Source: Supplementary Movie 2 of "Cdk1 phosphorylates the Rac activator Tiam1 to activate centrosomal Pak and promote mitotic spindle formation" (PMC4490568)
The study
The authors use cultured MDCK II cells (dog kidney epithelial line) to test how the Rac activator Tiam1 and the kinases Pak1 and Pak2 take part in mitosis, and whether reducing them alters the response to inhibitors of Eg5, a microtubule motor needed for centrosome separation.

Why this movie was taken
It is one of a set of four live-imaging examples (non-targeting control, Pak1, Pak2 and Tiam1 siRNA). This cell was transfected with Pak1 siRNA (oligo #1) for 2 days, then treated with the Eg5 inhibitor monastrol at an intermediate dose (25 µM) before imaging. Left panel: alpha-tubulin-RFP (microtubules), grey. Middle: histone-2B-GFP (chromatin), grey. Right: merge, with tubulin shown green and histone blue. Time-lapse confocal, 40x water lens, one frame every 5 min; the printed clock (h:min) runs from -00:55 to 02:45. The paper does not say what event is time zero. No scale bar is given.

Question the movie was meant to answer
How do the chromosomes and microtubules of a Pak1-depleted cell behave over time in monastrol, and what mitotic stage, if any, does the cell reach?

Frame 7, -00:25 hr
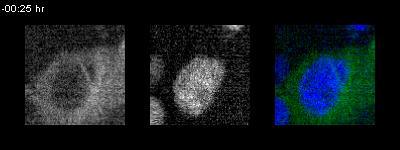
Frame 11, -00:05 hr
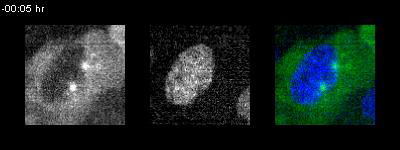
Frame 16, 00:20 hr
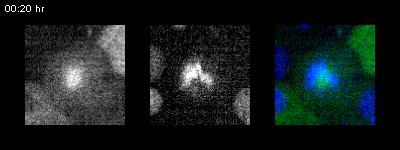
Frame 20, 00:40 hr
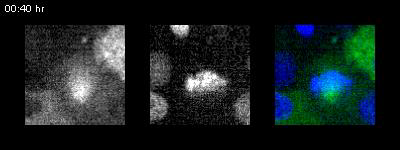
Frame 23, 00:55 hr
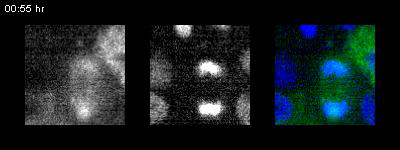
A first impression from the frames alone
Centrosomes separate in prophase, draw together after envelope breakdown, then give a bipolar anaphase. Seen: two asters move apart until 00:05, are closer by 00:10 when tubulin invades the nuclear space, and are replaced by one compact tubulin mass with a chromosome chevron by 00:20. Tubulin lies on both sides of the chromatin at 00:50, and two chromatin sets are apart at 00:55. Known: envelope-bound dynein and Eg5 can separate prophase centrosomes, and Kif15 can help a spindle with weak Eg5. Inference: with Eg5 weakened, prophase separation may depend on the nuclear surface, so poles fall inward when it goes and are pushed out again by another force. Pak1 loss may act on either step; one cell cannot say. A short bipolar spindle tipped in depth could mimic the collapse.

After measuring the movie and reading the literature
Spindle poles draw together after nuclear envelope breakdown
In three of three dividing dog kidney cells that became bipolar with the pole-separating motor Eg5 partly blocked (one each with reduced Pak1, Pak2 or Tiam1), the poles moved apart before the nuclear envelope broke down, came to about 35-60% of that distance in the image plane afterwards, and the cell still divided in two.

A complete merging of the poles in the Pak1 cell is not established, and its cause is untested. What is seen is that poles separated in prophase come closer after envelope breakdown in 3 of 3 cells that later become bipolar.

Cells push their centrosomes apart mainly with Eg5, against inward forces. The paper shows that lowering Pak1, Pak2 or Tiam1 lets more MDCK cells reach metaphase with Eg5 partly blocked. In the Pak1 cell the asters go from 17 px apart at -00:10 to 43 px at 00:05, about 13 µm by the scale bar of Supplementary Fig. 7e, and then to 34 px at 00:10 as tubulin enters the nuclear space. At 00:50 tubulin flanks the chromatin 19 px (about 6 µm) apart, and at 00:55 anaphase has widened this to about 43 px.

In between lies the doubtful part. I measured how much tubulin lies 18 px beyond the main focus on the chromatin side. Clear bipolar frames give 0.56-0.98 of the peak, and the control monopole at most 0.19. The Pak1 cell gives about zero at 00:20, like a monopole, and 0.30-0.52 at 00:25-00:45, between the two groups. A short spindle with one dim or tipped pole fits this best, but a brief monopole is possible. Tilt alone fits poorly with the shape of the chromatin plate.

The Pak2 cell goes from 55 px to 15-20, and the Tiam1 cell from 36 to about 12-21, with both poles visible. The approach is therefore not peculiar to this cell. The control asters do not visibly separate before breakdown, so it cannot say whether approach depends on the depletions.

The paper prints the compact, bipolar and anaphase stages of this cell without tracking its poles. Its fixed-cell means without drug fall from prophase to prometaphase in the Pak experiments but rise slightly in the Tiam1 experiment. The stronger fall here is what weak Eg5 might do; that is inference.

Elsewhere, Eg5-independent cells need prophase dynein and then prometaphase Kif15, and blocking Eg5 can draw centrosomes together even with the envelope intact. Dependence on the nuclear surface is untested here. The finding is a new case of a known force balance. 3D pole tracking at 1 min or faster, with no-drug cells and control cells that do separate in prophase, would decide.

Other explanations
1. Brief true monopole in this cell, then re-bipolarisation before anaphase (about 30%). For: frame 16 has no second pole by the test that finds one in all clear bipolar frames; chromosome chevron; a second pole is obvious only at 00:50. Against: far-side tubulin from frame 17, stable fitted distance in frames 17-22. An end-on short spindle at 00:20 would look the same.
2. Pole distance constant, only the axis tilts (about 5% as sole cause). Hiding 43 px as 20 px needs about 62 degrees, when a 38 by 12 px disc would look nearly round; 0.49-0.58 minor/major is measured in frames 18-22, against 0.29-0.39 in the other two cells. This assumes projection, not a thin section, and a formed disc; it weakens but does not refute. Some tilt is likely.
3. Drift, focus or splice artefact (about 5%). Against: chromatin and tubulin change together and the approach is present in three separate movies.
4. A Pak1-specific force: cannot be tested with one cell; the shared part also occurs after Pak2 and Tiam1 siRNA.
The reader's view that the nuclear surface holds weakly driven poles apart is untested. In U2OS cells separated centrosomes return toward each other on STLC with the envelope intact (PMC7262599), so the envelope is not always sufficient.

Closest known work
Nearest: PMC5509784 (opened, passages): Eg5-independent HeLa cells depend on envelope dynein in prophase and Kif15 in prometaphase to become bipolar (citing Raaijmakers 2012 and van Heesbeen 2013, not opened). Same two-step logic; differs in cells and has no Pak or Tiam1, and the passages read do not follow pole distance across breakdown.
PMC7262599 (opened, passages): separated U2OS centrosomes return toward each other on full Eg5 inhibition; before envelope breakdown rather than after.
PMC4900577 (opened, passages): RPE-1 spindles shorten and collapse on Eg5 inhibition, resisted by Kif15 and stable kinetochore fibres; drug added at metaphase.
PMC10791920 (opened, passages): centrosome positions up to envelope permeabilisation; no Eg5 weakening in the passages read.
PMC4490568 (source, opened): same cells and rescue; no pole tracking.
PMC5405935 (not opened, abstract): Kif15 helps separate poles in prometaphase.
Left as new: only the live 2D record, in three single cells under partial Eg5 inhibition, that the prophase separation is not kept through envelope breakdown although bipolarity is reached.

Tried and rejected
Two- against one-Gaussian fits as proof of a hidden pole: rejected, since the monopolar control also prefers two. Replaced by a directional test with bipolar positives and a monopolar control, which came out intermediate for frames 17-21 and monopole-like for frame 16. Saturation of the control peak raises its fractions if anything. Simple peak picking after 00:10 finds one peak and cannot see a dim pole. Tilt as sole cause: disfavoured. The frame 15 axial fit (9.5 px) and the Tiam1 frames 18-19 fits (12-14 px) rest on poorly formed plates and are not relied on. Control prophase asters: automatic peaks unreliable and output cut off, so that statement rests on viewing. 'Prometaphase distances are always shorter in the paper' was rejected after opening Fig. 3. Title and abstract searches found no paper tracking pole distance across breakdown at low Eg5 inhibition; weak evidence of absence.

